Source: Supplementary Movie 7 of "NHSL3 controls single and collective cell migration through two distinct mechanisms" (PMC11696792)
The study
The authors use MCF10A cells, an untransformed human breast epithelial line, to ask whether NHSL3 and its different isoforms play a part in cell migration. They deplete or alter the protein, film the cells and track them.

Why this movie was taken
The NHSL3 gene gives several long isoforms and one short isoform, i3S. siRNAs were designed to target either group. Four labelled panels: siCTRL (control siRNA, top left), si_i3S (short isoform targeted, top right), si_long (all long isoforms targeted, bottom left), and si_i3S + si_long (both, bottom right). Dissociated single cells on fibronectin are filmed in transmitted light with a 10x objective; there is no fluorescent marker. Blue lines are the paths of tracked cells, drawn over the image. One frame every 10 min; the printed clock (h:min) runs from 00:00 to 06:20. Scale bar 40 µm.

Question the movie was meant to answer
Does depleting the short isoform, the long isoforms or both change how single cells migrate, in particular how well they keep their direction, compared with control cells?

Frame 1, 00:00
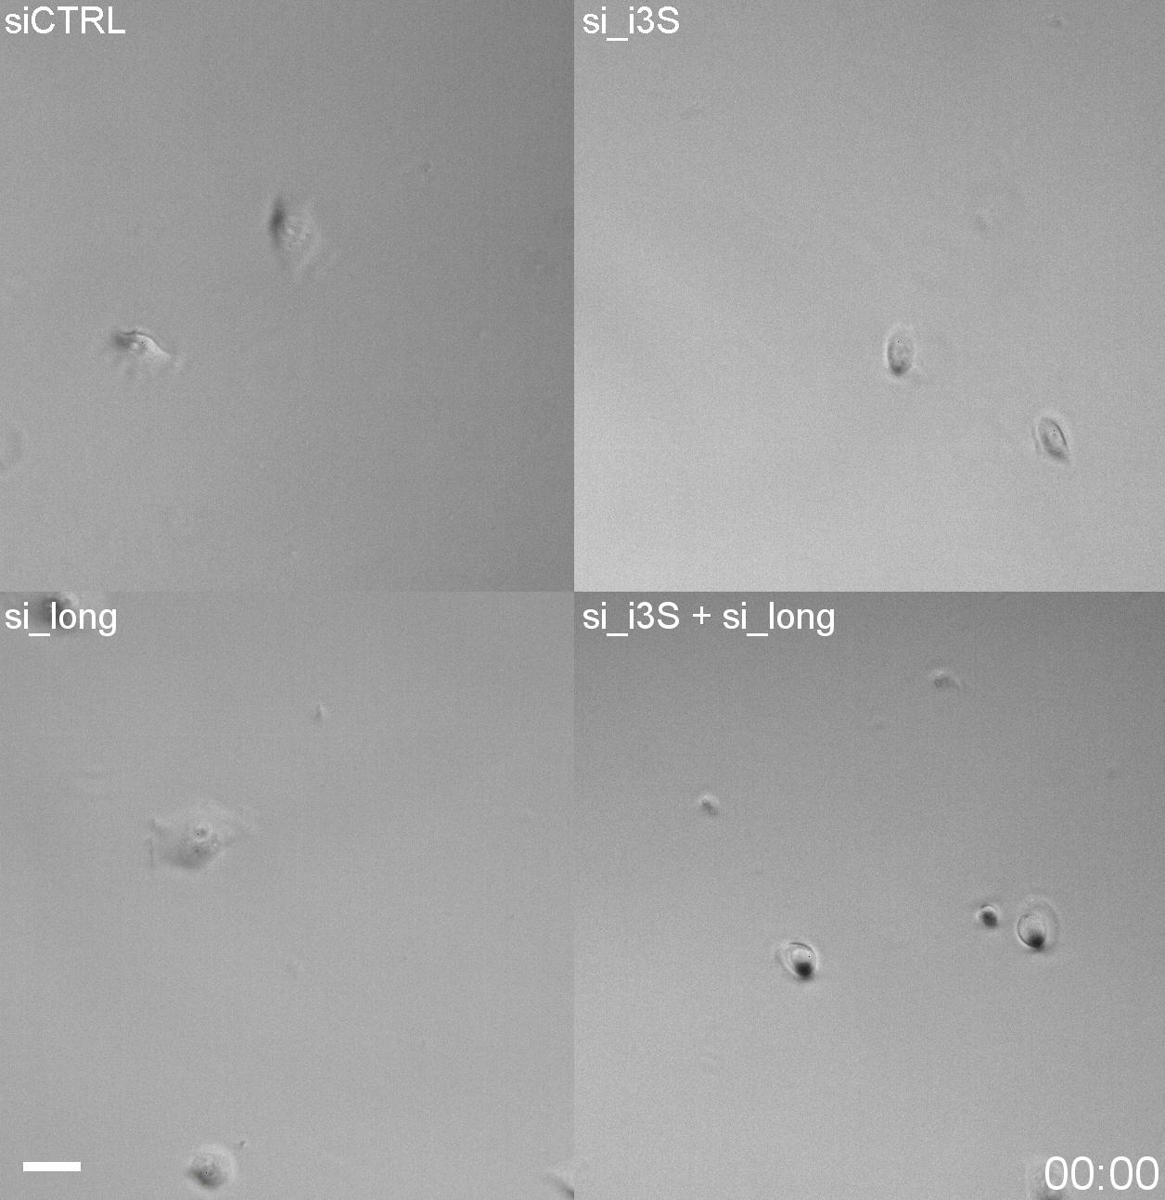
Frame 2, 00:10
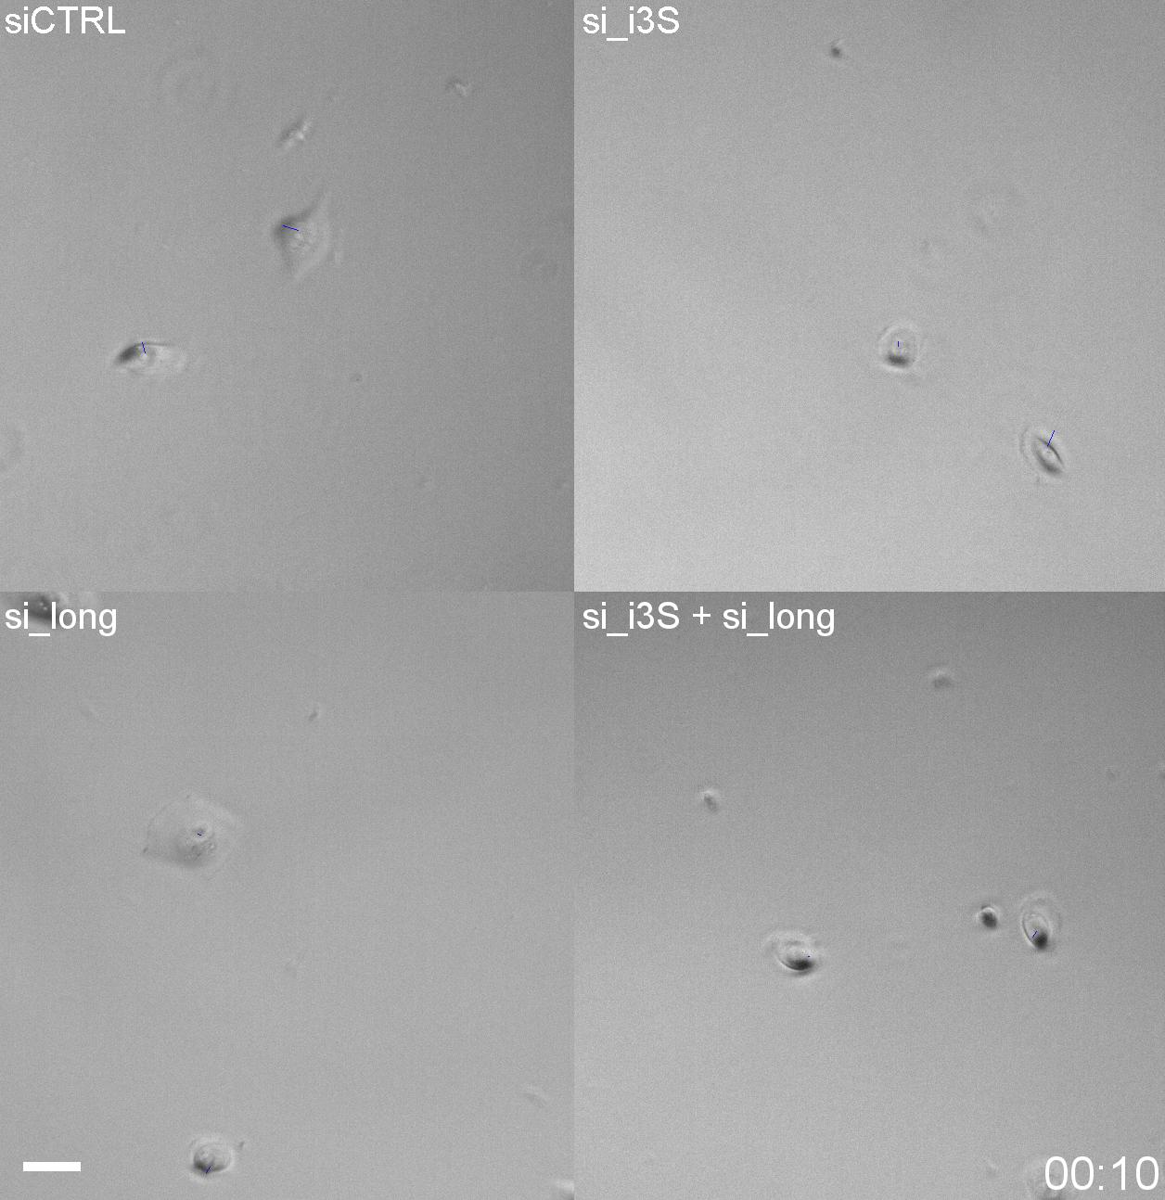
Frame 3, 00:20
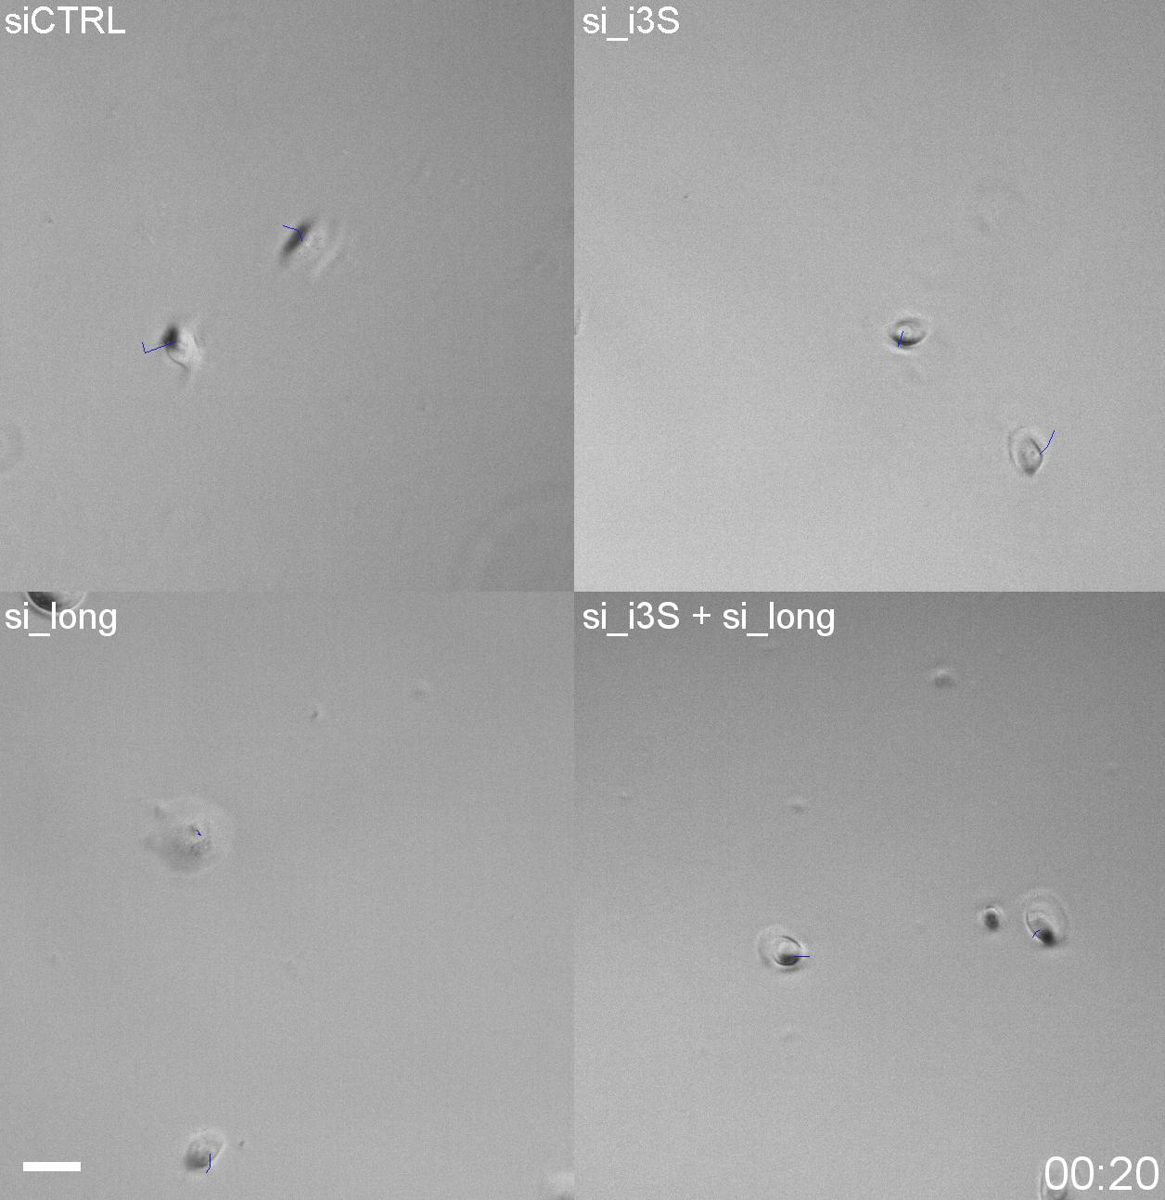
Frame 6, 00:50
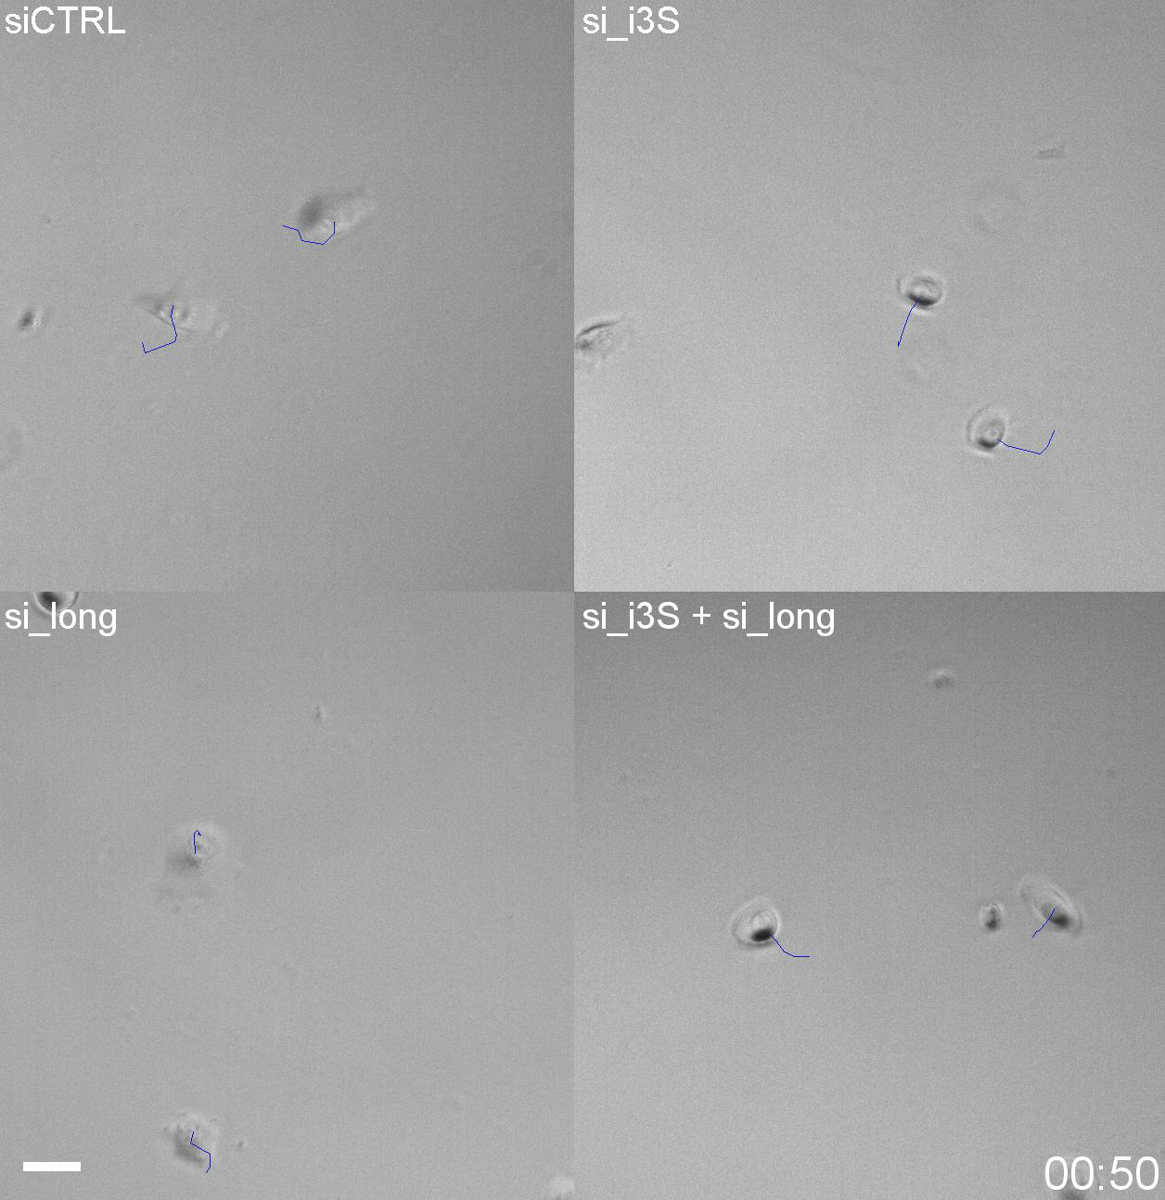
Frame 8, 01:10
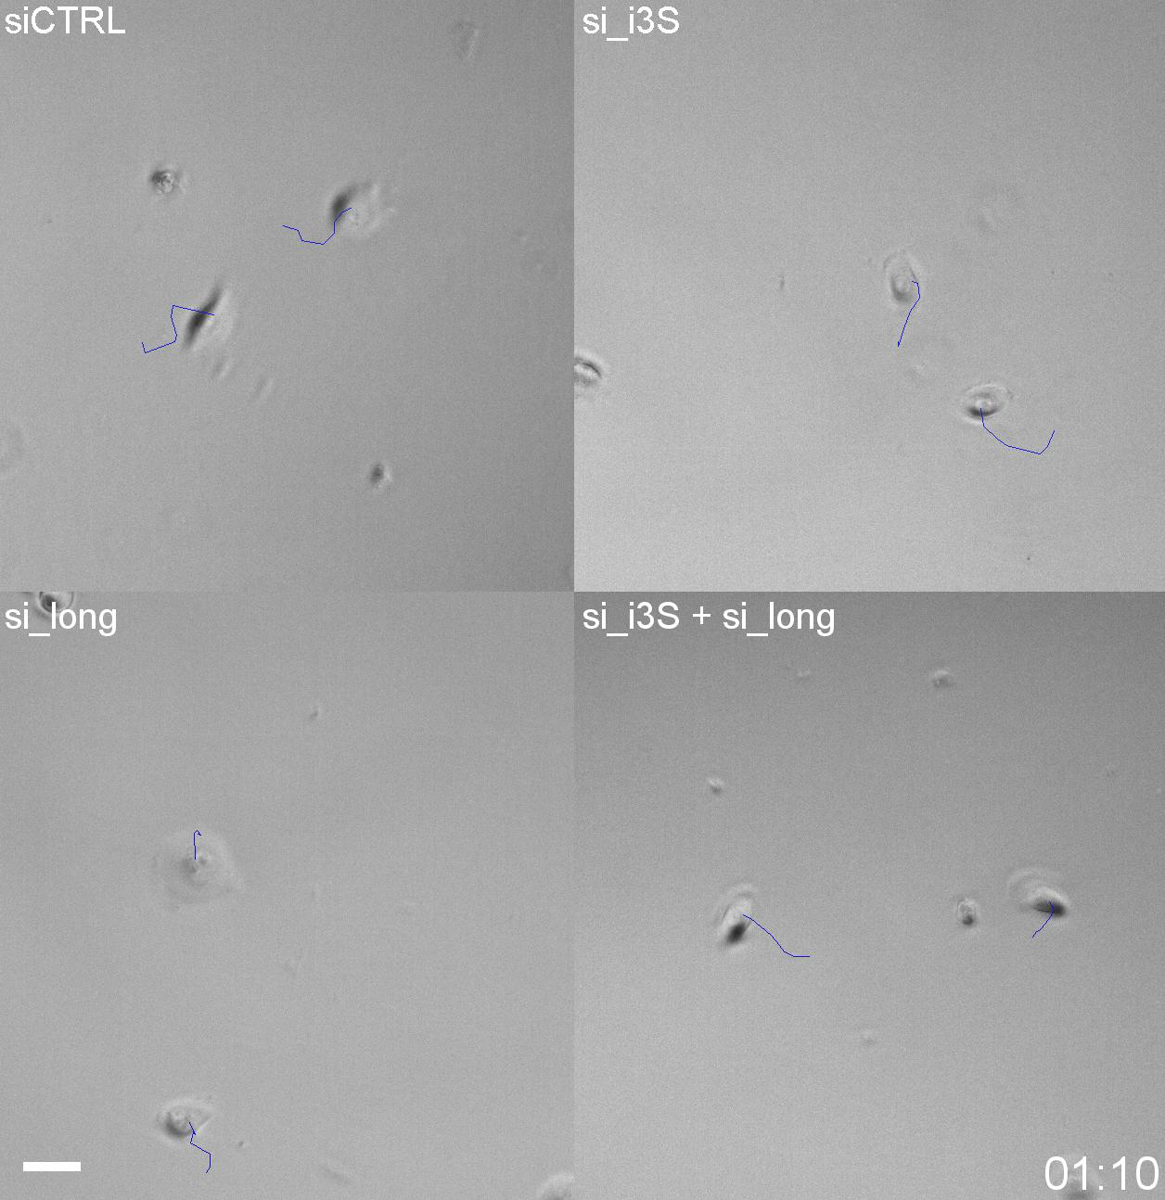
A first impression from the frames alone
Targeting the short isoform, alone or with the long ones, goes with better-kept direction; targeting the long isoforms alone does not. Seen: at 06:20 the i3S-targeted cells lie about 230 and 100 µm from their starts and both double-targeted cells about 125 µm. Controls lie about 35-45 µm away and si_long cells about 40 and 80 µm. Hourly straightness splits the same way (about 0.8 and 0.9 against 0.5-0.6). The upper control crawled as far as the upper i3S cell (about 405 and 370 µm), so its lost displacement comes from turning and not from lack of motility. Inference: i3S normally destabilises the leading front, and isoforms of one gene differ in this role. Limits: two tracked cells per condition, knockdown not shown, one control runs fairly straight late, and one i3S cell reverses.

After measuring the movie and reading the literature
Short NHSL3 form makes single cells turn
In this movie all four breast cells with the short form of NHSL3 targeted kept a straighter course than the four control or long-form-targeted cells, which is what the authors already report and plot from 60 cells per condition.

What could not be tested comes first: this movie has two tracked cells per condition, shows no knockdown, and is too slow to follow a leading front. It can illustrate an effect on turning but cannot establish it or its mechanism.

A migrating epithelial cell keeps its course as long as its lamellipodium is renewed in the same place. The first reader proposed that the short NHSL3 isoform, i3S, works against this and the long isoforms do not. The pattern is there: 4 of 4 i3S-targeted cells are straighter over one hour than 4 of 4 control or si_long cells (0.63-0.81 against 0.47-0.57). Cell centroids taken from the pixels, near the line tips, agree (0.70-0.81 against 0.31-0.62). The upper control and upper i3S cell crawl equally far (416 and 414 µm) but end 43 and 240 µm from their starts, so that control turns rather than stalls. The background is nearly still. Some measures do not separate the groups: direction over 10 or 50 min, and straightness over 30 µm of path.

In five other movies, 12 of 12 cells lacking all NHSL3 are straighter than the controls beside them. This is clear in Movies 1, 2 and 9, noisy in 8 and marginal in 6, where it ties with 20-min steps. In Movie 9, i3S restores turning in the knock-out (0.49, 0.59 against 0.85, 0.87) and its binding mutant does not (0.86, 0.81). In Movie 6 some long-isoform cells overlap the parental ones, so that movie alone does not show that only i3S rescues.

The source paper reports all this. Its text states the result and cites this movie; Fig. 2h plots the four conditions from 60 cells each, and Fig. 2c shows rescue by i3S only. It adds a partner, 14-3-3theta, which i3S brings to lamellipodia.

Two corrections to the reader follow. The displacement gap is exaggerated by the chosen cells: across the population the MSD of si_i3S cells is close to control, because they are straighter but slower, while si_long cells are slowest. And 'destabilises the leading front' is untested. NHSL1 does reduce lamellipodial stability, but through WAVE, which does not bind i3S, and cortactin at the edge is unchanged after i3S depletion in HME1 cells.

One loose end: si_long appears to lower i3S mRNA several-fold as well (Fig. 2g) without raising persistence. This may mean a trace of i3S suffices, or be a qPCR matter. The observation is real, the isoform-specific role is published, and nothing is left as new.

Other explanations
1. Chance or choice of two example cells. Against: Fig. 2h, n = 60, and 12 of 12 NHSL3-depleted cells in five further movies. For: it does explain the size of the displacement gap, as in Supp. Fig. 3b the MSD of si_i3S is close to siCTRL and some siCTRL cells travel far. 0.04 for the direction of effect; 0.7 for the exaggerated net displacement.
2. Speed rather than turning. Against: upper control and upper i3S cell have equal paths; in Supp. Fig. 3b si_i3S and double are slower than control yet more persistent. For: si_long cells are the slowest (0.45, 0.80 µm/min), so part of their low straightness is jitter over small steps; straightness matched for path length separates less well. 0.05 overall, higher for si_long alone.
3. Drift or tracking artefact. Against: still background, and pixel centroids agree. Below 0.02.
4. siRNA off-target. Against: KO clones and i3S rescue in the paper. 0.03.
5. si_long is not clean: it also lowers i3S mRNA to roughly 0.15-0.2 of control (read by eye, Fig. 2g). This does not remove the result but blurs 'long isoforms only'. 0.3 as a contributor.

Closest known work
PMC11696792 (source, opened): same finding, same movie, n = 60, rescue and a partner. Nothing is left as new.
PMC8478917 (NHSL1, opened in passages): NHSL1 loss raises persistence, and NHSL1 reduces lamellipodial stability; different gene, B16-F1 cells, speed rises, acts through Scar/WAVE, not shown as isoform-specific there.
PMC13578402 (NHS, opened in passages): NHS loss lowers persistence in MCF10A; long isoform rescues fully, short one partly; same isoform logic, opposite sign, different gene.
PMC10272187 (PPP2R1A and NHSL1, abstract only): migration persistence through an NHSL1-containing complex.

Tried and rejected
Corrected on re-check: the first pass over the other movies had merged the two KO tracks and the two parental tracks of Movie 9 into one each, and I had mislabelled an R135D track as KO. All tracks were redone with one seed per cell and the Movie 9 and Movie 8 overlays checked. Movie 8 overlays still show visible tip jitter, so its values are approximate.
Drift, repeated frames and tracking error as causes: rejected. A stricter colour threshold broke tracks. The first centroid script gave no output. Cell area and aspect ratio not used: flat lamellae are missed and n = 2. Front lifetime cannot be measured at 10 min and 10x. Movies 3, 4 and 5 not opened (Movie 3 is another cell line, 4 and 5 are wounds).

